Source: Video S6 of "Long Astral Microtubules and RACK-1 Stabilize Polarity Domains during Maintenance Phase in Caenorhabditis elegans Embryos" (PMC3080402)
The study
The authors use feeding RNAi and live spinning disk confocal imaging of one-cell C. elegans embryos to ask how the anterior and posterior regions of the cell cortex are set up and kept, and whether the scaffolding protein RACK-1 and microtubules have a part in this.

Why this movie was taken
It shows one embryo from a rack-1(RNAi) worm expressing DYN-1-GFP (dynamin, a large GTPase, shown in greyscale; brighter means more DYN-1-GFP). A separate movie shows a control embryo. Single panel; anterior is to the left and posterior to the right. Each frame is a maximum projection of 4 confocal planes at the cortex, 0.5 µm apart, taken with a 63x objective. Frames were captured 20 s apart, so the 64 frames cover about 21 min; the paper says playback is at 7 frames per second. No clock or scale bar is visible in the frames supplied.

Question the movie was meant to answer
Where is DYN-1-GFP on the cortex of an embryo depleted of RACK-1, and does its distribution or appearance change over time?

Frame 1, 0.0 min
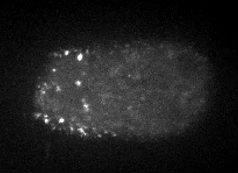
The one-cell C. elegans embryo is dividing its cortex into two domains before an unequal first cleavage. Normally the sperm-derived centrosome marks the posterior, the actomyosin network contracts toward the anterior, and cortical flow carries PAR-3, PAR-6 and PKC-3 forward while PAR-1 and PAR-2 take the rear. Dynamin (DYN-1) works at the membrane in this layer: its GTPase collars pinch off endocytic vesicles, and in other work on this embryo endocytosis is enriched anteriorly and helps keep the PAR domains apart. RACK-1 is a scaffold linked to dynein and microtubules, so depleting it tests whether microtubule-based organisation or trafficking shapes where dynamin sits.

This embryo is already polarised for DYN-1: nearly all bright DYN-1-GFP foci lie in the anterior half, over the surface and along the margins, whereas the posterior has mainly diffuse signal, probably cytoplasmic. RACK-1 depletion has therefore not abolished this asymmetry. Several foci are large and irregular, some apparently joined; taking a typical 50 µm embryo, the biggest spans 1–2 µm, far more than a single endocytic pit, so they are probably clusters of pits, vesicles or dynamin aggregates. Whether that clumping comes from losing RACK-1 needs the control. No cleavage furrow is visible; the exact cell-cycle stage cannot be read from this marker.

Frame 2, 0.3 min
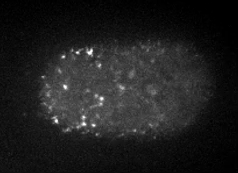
The anterior cortex keeps its DYN-1 enrichment while the population of foci rearranges within 20 s. The strongest foci still lie in the anterior half and along its margins, but few can be matched with confidence. Some may have moved, and others may have assembled, dispersed or left the thin cortical slab, as expected of busy endocytic membrane. The anterior outline drew in by about 1 µm while the posterior outline did not clearly follow, so posterior displacement of the most anterior foci is not by itself evidence of cortical flow; the sampled plane may have changed slightly.

One anterior focus now has a thin tail a few micrometres long. This could be a dynamin-coated membrane tubule, a row of unresolved small foci, or a focus that moved during image capture. Weaker foci are now visible near mid-embryo and along the margin farther back, so the DYN-1 boundary is graded rather than sharp. With just two time points, a small change in the cortical plane sampled could explain their appearance, and the domain cannot yet be said to be spreading.

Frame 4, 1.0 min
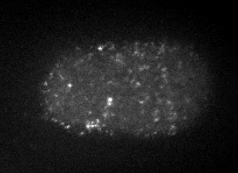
DYN-1 foci now occupy much more of the cortex: many small, faint ones have appeared behind mid-embryo, leaving only a posterior cap of roughly the last fifth mostly clear. They were present at 0.7 min and persist now, so this is more than single-frame flicker, strengthening the earlier hint of spread. New endocytic sites may be assembling there, although a change in the sampled depth is not excluded. The brightest clusters remain anterior, but fewer stand out.

Several anterior foci can be followed through the interval, including a close pair and a single focus nearer the pole. They last at least 40 s, which favours stable clusters over individual short-lived pits. They shift posteriorly by about 1–3 µm, by unequal amounts, so whole-embryo drift may not explain it all. Normal cortical flow runs anteriorly; these could be subcortical structures carried by posterior cytoplasmic return flow, or the embryo may be rolling. The thin tail is gone, so it was transient.

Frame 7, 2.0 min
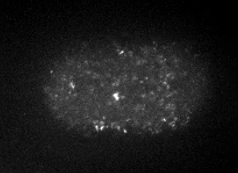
The DYN-1 asymmetry keeps weakening, because foci disappear from view at the anterior margin while the rear cortex keeps its many small ones. The string of spots that lined the anterior end is nearly gone, whereas small foci still dot the posterior half up to the mostly clear cap. Pits there may be finishing faster than new ones form. However, the embryo's outline draws in by roughly 1 µm on nearly every side, as expected if the imaged slab is becoming shallower, so the anterior edge has probably partly left it.

The large anterior clusters persist and remodel. The close pair became one compact, irregular body within 20 s and has held together since, so vesicles or dynamin assemblies have probably clustered or fused. The focus nearer the pole lengthened, and the lateral-margin cluster broke into several spots.

The compact body and the margin cluster moved about 2 µm posteriorly, but the focus near the pole moved less than 1 µm. This uneven motion argues against simple drift and fits subcortical return flow, though rolling remains possible.

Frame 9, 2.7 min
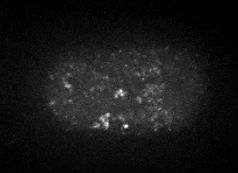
The rear of the cortex is clearing. The DYN-1-free cap has widened in two successive steps to nearly the last quarter of the embryo, and the small foci ahead of it now gather into loose patches. Anterior cortical flow could sweep endocytic sites forward this way, as in polarity establishment, but faster loss of foci at the rear is also possible, as is a slight retreat of the posterior from the imaged slab.

The large assemblies are loosening or enlarging. The compact mid-embryo body held together at first, then opened into several lobes, so its earlier joining was probably reversible clustering rather than full fusion. The lateral-margin cluster expanded into a branched aggregate several micrometres long and moved inward while a bright focus on the opposite margin vanished, which makes some rolling more likely. Rolling alone does not explain why the focus near the anterior pole moved about 1 µm anteriorly while the mid-embryo body moved posteriorly. Foci near the anterior margin have partly returned, so their loss was not lasting.

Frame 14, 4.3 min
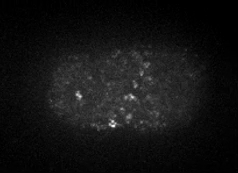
The cortex is now drawing DYN-1 assemblies toward mid-embryo from both sides. Small foci behind the middle have shifted anteriorly and coarsened into a few larger spots, partly aligned across the embryo, leaving roughly the last third mostly clear. The posterior outline barely moved, so this supports anterior cortical flow over simple retreat from the imaged slab, though turnover could contribute. Meanwhile the anterior focus and mid-embryo body each moved about 3 µm posteriorly, reversing the anterior focus's earlier forward step.

Opposing flows converge where pseudocleavage and cytokinetic furrows form in this embryo, but no furrow is visible here. Cortical flow paired with subcortical return flow also fits. The anterior focus moved sideways more than the mid-embryo body did, so rolling alone is insufficient.

The anterior cortex has lost many small foci, weakening its enrichment. The margin cluster shrank and dimmed by 3.7 min, then a compact bright group appeared there, suggesting repeated dispersal and reclustering, or movement through the imaged slab.

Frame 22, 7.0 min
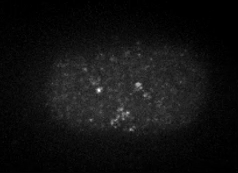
The cortex now keeps its brightest DYN-1 in a few large, central assemblies, while the smaller foci thin out and then return: about 34 foci can be counted at 4.3 min, 22 at 6.0 min and 30 at 7.0 min. The loss is therefore temporary, through turnover or a passing change of focus. The row of spots across mid-embryo was largely gone by 5.7 min, so the earlier convergence did not build a lasting band, and no furrow is visible.

The anterior focus advanced about 6 µm posteriorly, while the mid-embryo body and lateral-margin cluster moved only 2–3 µm. This favours continuing posterior transport, probably by subcortical flow, over simple drift. All three also shifted away from that margin, which suggests some rolling.

The margin cluster dispersed, briefly became a line about 4–5 µm long at 5.3 min, then broke into spots by 5.7 min. This could be a dynamin-coated tubule that fragmented, or vesicles that briefly aligned. A neighbouring focus brightened until 6.0 min and was gone by 6.7 min, through disassembly or by leaving the slab. DYN-1 assemblies thus remain dynamic without RACK-1, while the posterior stays mostly clear of bright foci.

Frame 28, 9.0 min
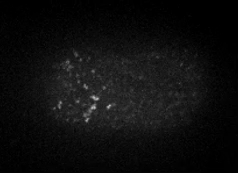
DYN-1 is again confined to the anterior cortex, in this RACK-1-depleted embryo as at the start. Until 8.0 min the old assemblies persisted: the mid-embryo body spread into two lobes, the anterior focus moved about 7 µm toward the lateral margin, and the margin cluster slid partly off the imaged cortex. By 8.3 min the anterior focus was no longer recognisable, a new set of foci stood in the anterior, and the brightest object was a compact cluster at that margin: the old margin cluster, or the central body carried there. By 9.0 min the new foci fill roughly the front 40%, with few weak spots behind.

This change within 20 s is too abrupt for endocytic assembly alone. The cortex, or the whole embryo, has probably rotated about its long axis: the new foci first appear as streaks running across the embryo, then lie about 5 µm and 2 µm nearer the same margin at the next two steps. In other work the cortex rotates directly before the contractile ring forms, in embryos under compression (PMC6803361), so division may be near. The diffuse signal dims while the outline keeps its size, so a change in sampled depth is possible but not established. The chain at 8.7 min already resolves into spots, probably aligned foci rather than a tubule.

My earlier reading of weakening asymmetry may therefore partly reflect which surface or depth was sampled.

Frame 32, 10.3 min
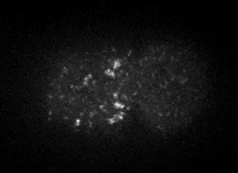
The embryo is beginning to furrow, while its cortex carries large DYN-1 assemblies toward the cleavage site. By 10.3 min both margins indent slightly behind mid-embryo, more deeply on one side. That position fits the unequal first cleavage, with a larger anterior cell; pseudocleavage is less likely but not excluded without a nuclear marker.

Anterior foci move roughly 5–8 µm posteriorly over 80 s while the anterior outline does not follow. Several keep their order and stop just ahead of the furrow. That is about 4–6 µm per minute, close to the 6 µm per minute reported for anterior myosin converging on the equator before cleavage (PMC6803361), so the same flow probably gathers these endocytic clusters. Local recruitment may add to this, since they also brighten. Two clusters near the opposite margin become prominent at 10.0 min; they can be traced back to faint groups there at 9.0 min, so they brightened as they travelled rather than newly rotating into view.

The foci also drift a further 2–3 µm toward the same margin as before, so the roll I noted earlier may be the whole-cell rotation known to occur around anaphase. Behind the furrow there are only small, faint foci, so RACK-1 depletion leaves most bright DYN-1 on the prospective anterior side.

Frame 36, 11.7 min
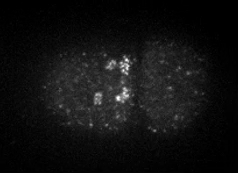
The embryo is cleaving unequally into the larger anterior AB and smaller posterior P1. By 11.0 min the furrow spans the imaged surface as a dark gap, confirming cytokinesis over pseudocleavage; whether it has closed inside cannot be seen from the cortex.

Large DYN-1 assemblies gather along AB's edge, mostly merging into two patches beside the furrow by 11.3 min, while two trailing clusters advance about 6–8 µm posteriorly. The outline shifts little overall, so cortical flow toward the contractile ring probably carries them. The sideways motion reverses: by 11.0 min AB's clusters head toward the margin opposite to the one they approached before furrowing, the lower patch by about 6 µm, while the patch near that opposite margin barely moves. This is therefore not simply the earlier rotation continuing. AB's cortex may be unwinding or flowing separately now that a furrow divides it from P1, whose foci are too faint to follow. The bright DYN-1 stays on AB's side, so the furrow now coincides with the asymmetry without RACK-1.

The patches now resolve into many small puncta, supporting vesicle or pit clusters over solid aggregates. From 11.3 min, P1 shows more distinct scattered foci, perhaps resumed endocytosis or a shift in the sampled cortex.

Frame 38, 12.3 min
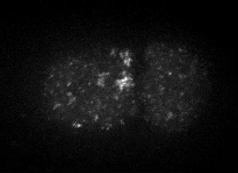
Cortical flow toward the furrow has nearly stopped, while AB's surface continues to turn sideways. The two DYN-1 patches beside the division plane move less than 1 µm posteriorly and the trailing cluster only about 1 µm, against 6–8 µm for the trailing clusters earlier. This suggests the contractile ring has finished, or nearly finished, drawing in cortex. All of them shift roughly 2–6 µm toward the same lateral margin. The patch nearest that margin moves least, as a curved surface turning out of view would, although another cluster close to it moves farther, so turning is not the whole story.

Several bright, partly elongated foci appear in anterior AB and along the opposite margin, mostly by 12.3 min. Rotation could bring them into view; new endocytic assembly could too, and motion during capture may lengthen them.

The trailing cluster loosens and dims, while the central patch persists but is rearranged. P1 keeps only small, scattered foci, so the strong AB bias persists after furrowing without RACK-1.

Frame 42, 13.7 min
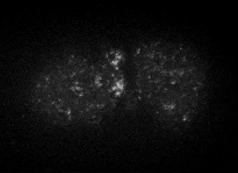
AB and P1 are rounding into separate daughters, and their DYN-1 assemblies are loosening. The cleft widens into a deep notch on one lateral margin as AB's outline draws back there, probably as cortical tension rounds each cell. The division plane shifts about 3 µm anteriorly with AB's outer edge while P1's posterior edge barely moves, so the patches' forward shift is largely movement of AB, not cortical flow.

The sideways turning slows after 12.7 min, and the central patch drifts slightly back. Both patches stay beside the division plane but dim and open into networks of puncta, one almost ring-like by 13.7 min, as expected if clustered vesicles or pits disperse once flow no longer packs them.

A faint cluster lies in the cleft from 12.7 to 13.3 min, then nearly fades. Dynamin acts in late cytokinesis in other work, but this could be ordinary cortex passing through the slab.

P1 gains more small foci and two stronger clusters, softening but not erasing AB's bias.

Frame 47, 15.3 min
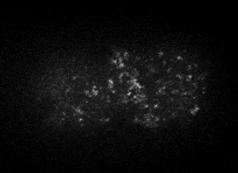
AB and P1 are settling back against each other after rounding. The cleft between them stays open until 14.3 min, then narrows from 14.7 min as AB's surface moves toward P1: its central patch shifts about 5 µm posteriorly and two clusters farther forward follow by about 4–5 µm, while P1's outer edge barely moves. In this embryo, daughters normally relax and flatten together once cytokinetic tension falls; renewed cortical flow could also contribute. The patch nearest one lateral margin moves under 2 µm, so the line of DYN-1 beside the boundary tilts.

The central patch stays compact until 14.3 min, then spreads into an oblique, loose chain of puncta, continuing the dispersal of the furrow-packed clusters. A loose patch also builds on P1's front margin beside the notch by 15.3 min, perhaps from the faint group that reappears in the cleft at 14.0 min. Some DYN-1 there is not surprising: in other work early endosomes are enriched over AB and the front 20–30% of P1 (PMC1876258).

P1's foci become brighter and more discrete, out to its posterior margin, so AB's bias is now weak and P1 shows no clear polarity of its own. Resumed endocytosis is plausible, but the diffuse signal dims and AB's front fades, so the slab may sample P1's cortex more superficially and AB's less well.

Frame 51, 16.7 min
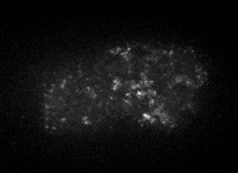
The cortex is regrouping its DYN-1: P1's discrete foci draw together into looser patches rather than vanish, while the assemblies around the AB–P1 boundary break up and partly recompact. P1's sharp puncta last until 15.7 min, then give way to patches and an arc near its posterior margin with clearer cortex elsewhere, yet the number of foci that can be counted in the rear third stays about the same. This points to clustering more than to endocytic sites finishing. They also stand out less at 16.7 min because the diffuse signal rises. AB's front becomes distinct at 16.0 min, blurs at 16.3 min and returns with foci by 16.7 min, so the sampled depth is changing, which limits what can be concluded about P1's endocytic activity.

The oblique chain splits into separate clusters, and a bright focus appears in the patch nearest one margin only at 16.7 min, by assembly, clustering or entry into the slab. That patch shifts about 2–3 µm posteriorly while the one near the opposite margin moves outward, so simple drift is insufficient.

Part of the chain now lies behind the marginal notch; without a membrane marker, my assigning these patches wholly to AB was too firm.

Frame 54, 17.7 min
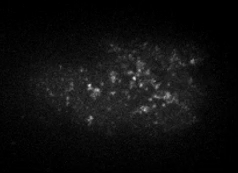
P1's cortex is probably turning sideways relative to AB's as the daughters settle together. P1's loose patch shifts about 6–7 µm toward the margin opposite the notch, and the assemblies just behind the boundary move up to 6 µm the same way. AB's cluster just ahead of the boundary moves only about 2 µm, and clusters farther forward barely shift sideways, so rigid rolling of the whole embryo is not enough. Differential cell rotation or lateral cortical flow in P1 could produce this. Meanwhile the notch disappears from the outline, either because the cells flatten together or because it turns out of view.

The central chain opens into separate puncta with one sharp focus, while P1's posterior arc largely fades, so clusters keep rearranging. AB's front alternates between broad and tapered, and the bright marginal focus dims, returns and dims again. This fits changing sampled depth and weakens assembly as an explanation for that focus. Strong foci now span the boundary, without clear anterior confinement.

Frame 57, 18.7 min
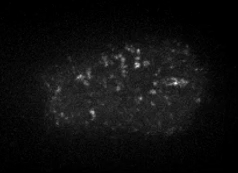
AB and P1 now turn sideways more nearly together, so whole-embryo rolling explains more of the motion and the differential rotation I proposed at 17.7 min looks less sustained. P1's large patch and AB's main anterior cluster shift about 3–4 µm toward the same lateral margin, with the assemblies around the boundary following. AB's cluster near the opposite margin shifts less, as expected on a curved surface. Rolling is not everything: AB's main cluster also ends more anterior and P1's patch more posterior, so the cells may be reshaping, although lengthwise positions jitter between frames.

P1's DYN-1 patch opens into a row of puncta at 18.0 min, then condenses into a band about 6–7 µm long with a bright focus. Vesicles or pits may be reclustering, though motion during capture could exaggerate the final streak. The boundary assemblies gather by 18.3 min, then separate again. Strong foci remain in both cells, while one lateral side is mostly bare: DYN-1 is patchy, without clear anterior confinement.

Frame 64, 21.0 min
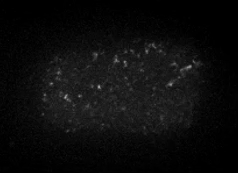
AB and P1 no longer turn together, so the whole-embryo rolling I favoured at 18.7 min is not enough. AB's clusters move toward one lateral margin, about 5–6 µm for the main one if I have followed it correctly, while the one nearest that margin fades at the edge. P1's patch stays within about 1 µm of its place across the embryo until about 20.0 min, then moves roughly 4 µm toward the opposite margin. The clusters behind the boundary rearrange but on average shift by less than 1 µm. Rotation between the cells or opposing cortical flows could produce this. In other work AB's cortex counter-rotates as it divides (PMC7394549), but no second furrow is visible here.

P1's patch breaks up at 19.3 min, then aligns into an oblique chain with a straight segment 3–4 µm long. Its clumped origin favours aligned vesicles or pits over one tubule.

Many foci dim, perhaps through turnover, sampled depth or bleaching. Both cells keep bright DYN-1 clusters, so the early anterior restriction has not returned.

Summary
In the one-cell embryo, PAR domains and actomyosin flow divide the cortex into anterior and posterior regions, and DYN-1 acts where membrane is internalised. This RACK-1-depleted embryo begins with bright DYN-1 foci almost confined to the anterior half. By 1.0 min small foci extend behind mid-embryo, and from 2.7 to 4.3 min they gather into patches and a transient mid-embryo row. By 7.0 min the brightest DYN-1 lies in a few large central assemblies. At 8.3–9.0 min a different set of foci appears, again mostly anterior, after an abrupt change that probably reflects rotation of the cortex or embryo just before division.

At 10.3 min the embryo furrows while large assemblies move toward the division plane, probably on cortical flow, and by 11.7 min it is cleaving into AB and P1, with AB's sideways motion now reversed. Once the movement toward the furrow stops, the patches loosen from 13.7 min. Discrete foci are prominent in P1 by 15.3 min, and at 21.0 min both cells hold patchy DYN-1.

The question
DYN-1-GFP is clearly anterior at 0.0 min, so RACK-1 depletion did not prevent the asymmetry. Its distribution and appearance then change: small foci reach the posterior half (1.0–2.7 min), irregular clusters form, anterior bias returns (9.0 min), foci collect ahead of the furrow (10.3–11.7 min), and bright foci occupy both daughters (15.3–21.0 min).

The control movie shows a difference. Before division the control keeps nearly all its foci in the front two-thirds: about 3–12% lie in the rear third, against about 35% here at 1.0–2.7 min. After division AB keeps a clear bias in the control, with up to about 24% in the rear third, against about 43% here at 14.7–18.7 min. Control clusters are also smaller before division. The anterior restriction therefore appears less well maintained in this embryo. Two cautions remain: its outline shrank by about a tenth in length during the early spread, so the imaged slab probably became shallower, and this is one embryo against one control, without PAR, nuclear or microtubule markers.

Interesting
1. DYN-1 clusters collect on the anterior side of the furrow (10.3–11.7 min), then loosen. They approach it at about the speed reported for converging myosin (PMC6803361), so cortical flow may pack endocytic sites there. Larger clusters also form at cleavage in the control, but stay more scattered. I am fairly sure of the accumulation, less so of the cause. Imaging with myosin and membrane markers, and reducing flow by partial myosin depletion, would test it.

2. Large assemblies repeatedly cluster and open into puncta (2.0–2.7 and 11.3–15.3 min), and some line up (5.3 and 21.0 min). They are probably grouped pits or vesicles rather than solid aggregates or long tubules. Foci also line up in the control around cleavage, so alignment alone need not come from RACK-1 loss. Confidence is moderate. Faster, higher-resolution imaging with clathrin and RAB-5, plus photobleaching, would distinguish these.

3. The cortex turns sideways toward one margin before furrowing (8.3–10.3 min) and back toward the other as AB and P1 separate (11.0–12.3 min). The control also turns sideways around cleavage, so rotation itself is not a RACK-1 effect. I am fairly sure of the reversal in AB, not of its cause. Opposite motions of the two daughters later (about 20.0–21.0 min) are less certain, because foci were hard to follow. Whole-volume imaging with membrane and myosin markers, in control and depleted embryos, would show whether the cells rotate against each other and whether RACK-1 matters.

